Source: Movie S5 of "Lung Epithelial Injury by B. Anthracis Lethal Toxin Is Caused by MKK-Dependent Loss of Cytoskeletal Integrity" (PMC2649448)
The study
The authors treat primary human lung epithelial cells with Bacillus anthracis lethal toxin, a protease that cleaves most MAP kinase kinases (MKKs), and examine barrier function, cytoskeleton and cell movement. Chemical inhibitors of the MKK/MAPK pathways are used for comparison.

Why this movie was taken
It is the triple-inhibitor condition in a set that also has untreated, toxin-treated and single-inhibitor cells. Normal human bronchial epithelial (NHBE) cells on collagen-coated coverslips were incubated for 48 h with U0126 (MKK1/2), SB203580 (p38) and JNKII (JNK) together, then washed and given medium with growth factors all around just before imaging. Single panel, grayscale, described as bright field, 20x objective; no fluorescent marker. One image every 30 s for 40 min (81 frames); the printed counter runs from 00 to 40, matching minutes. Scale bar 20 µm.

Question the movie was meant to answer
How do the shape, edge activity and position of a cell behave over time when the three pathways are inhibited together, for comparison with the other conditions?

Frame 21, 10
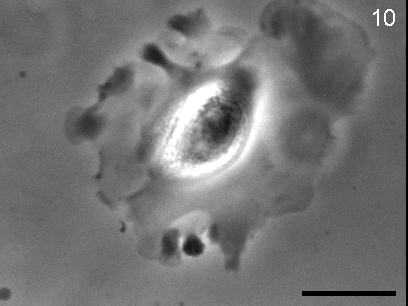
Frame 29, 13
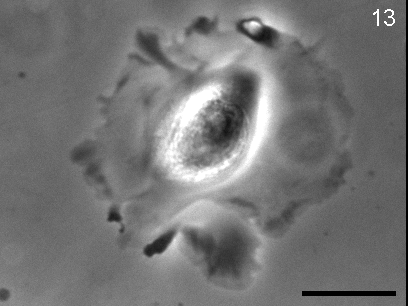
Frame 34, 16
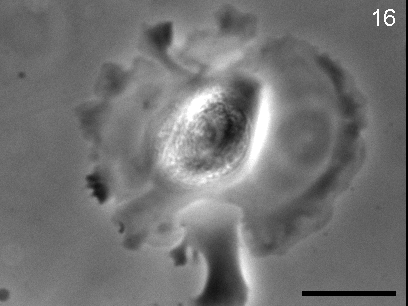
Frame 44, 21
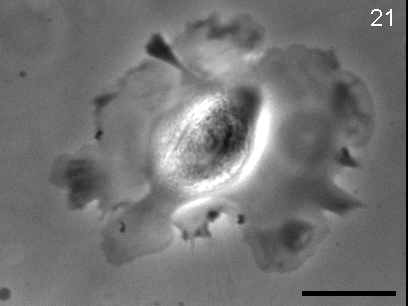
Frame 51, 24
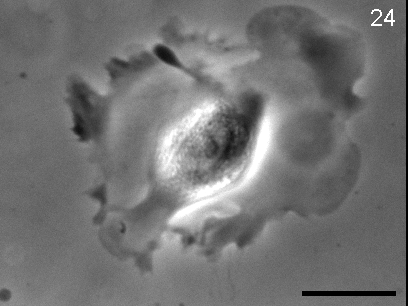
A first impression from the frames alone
Two long-lived pale arches separate the cell from lobes lying outside them. While nearly every lobe lasts only minutes, two pale zones with smooth curved inner borders persist. The one by the stalked knob is present from frame 1. The one under the body follows the notch of frames 5-12, and its border becomes a bright crescent from about frame 39 to the end. Small lobes repeatedly form on their outer sides (frames 17-19, 39-49, 62-67), so these zones are not plain concave edges facing bare collagen. They may be thin membrane sheets hanging free between anchored points, gaps in the lamella, or thick arcs with strong halos. Persistent zones like this could keep failed protrusions returning to the same places, a kind of site memory. Persistence is seen; structure is inferred.

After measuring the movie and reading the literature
Pale curved zones beside short-lived cell lobes
In one drug-treated lung cell, two bright curved zones lie between the cell and short-lived lobes outside them; one lasts most of the movie, the other is rebuilt after a lobe snaps back, and whether they are thin cell sheet, bright optical halo or gaps could not be settled.

What cannot be settled comes first. Deciding whether the pale zones are thin sheet, halo or gap needs z-sections, a membrane dye or interference reflection, and these files have none. The account below is of two zones in one cell.

One zone is as the first reader described. Beside the stalked knob, a lens-shaped pale area with a smooth inner border lasts from frame 1 to about frame 70, while lobes outside it come and go. At matched distance from the body it is brighter than the plain right flank, 148-176 against 103-132 in four frames, and it is brightest away from the body, so body halo alone is not enough. Its dependence on lobe halo is unclear: no relation in a fixed window (rho 0.03), a moderate one in a moving window over the whole movie (rho 0.45).

The other zone is a sequence. It appears at frames 12-13 behind a new lobe, and its inner border moves about 5 µm inward in 11 minutes. A larger lobe then stretches out of the picture and recoils at least 10 µm in 30 seconds, between frames 36 and 37, leaving fine lines on the substrate. A rebuilt zone follows, and the later crescent is increasingly the halo of the approaching cell body. This sector was just as bright in frame 1, before the arch existed, so its brightness alone is no evidence of a special structure.

The reading I favour, at about 55%, is that thin lobes extend from or beneath a thicker curved border and are seen through its halo. One toxin-treated cell shows a thin lobe filling a notch with a bright band left at the old edge; one JNK-inhibited cell shows a sheet between bright border and dark lobes. That is 2 of 5 other movies, one cell each; the untreated cell has a bright concave rear without lobes. No effect of treatment can be claimed. Actin images of two toxin-treated cells fit, but none exists for the triple inhibitor.

Site memory fails: arch sectors had fewer lobe onsets than the rest in 10 of 12 settings.

The paper prints a frame of this movie with both arches in Fig 4B, without comment. The nearest paper I opened reports ruffling edges directly against a stable actin body in MEK-inhibited Cos7 cells (PMC6635457). What remains new is small: one lasting curved zone and one rebuilt after a recoil.

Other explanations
1. Phase halo over bare collagen or a real hole (about 25%). For: rho 0.45, pre-existing bottom brightness, late crescent is body halo. Against: ordinary concave edges at the right reach only about 129 (frames 18 and 50); lobes beyond the zones stay joined to the cell; top zone peaks away from the body.
2. Freely hanging sheet between anchored points (about 15%). For: recoil of at least 10 µm in 30 s and lines left behind (1 event). Untested: contact.
3. Site memory (under 3%). Against: arch sectors have fewer onsets in 10 of 12 settings.
4. Splice or drift (under 2%): rejected; focus judged by eye only.

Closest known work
Nearest: PMC6635457 (opened by keyword). In MEK- or RSK-inhibited Cos7 cells the ruffling edge abuts the stable actin meshwork of the cell body with minimal lamella expansion. Same: ruffling edge directly against a stable body under MEK inhibition. Differs: actin marker, edge speeds, no curved pale zones. Left as new: only the persistence of one curved pale zone and the rebuilding of another after a recoil, in one NHBE cell.
PMC12527913 (opened by keyword): concave epithelial edges favour actin bundles and purse-string movement, convex edges lamellipodia. Differs: MDCK gaps.
PMC3914813 (opened by keyword): model of lamellipodia that form and collapse repeatedly; no arches.
PMC4309897, PMC7407199 and PMC2535565: abstract openings only.

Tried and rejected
Steepest-gradient border tracking mis-locked often; only consistent stretches at x=190 used. Body-distance halo control: bright-core segmentation became unreliable after about frame 24 (implausible profiles from frame 34), so only frames 1-24 used. Lobe-brightness correlation gave different answers with fixed and moving windows; both reported. Site memory at 12 settings: no excess. Patch phase correlation for drift was unreliable, replaced by landmark centroids. Two literature queries gave no direct match.

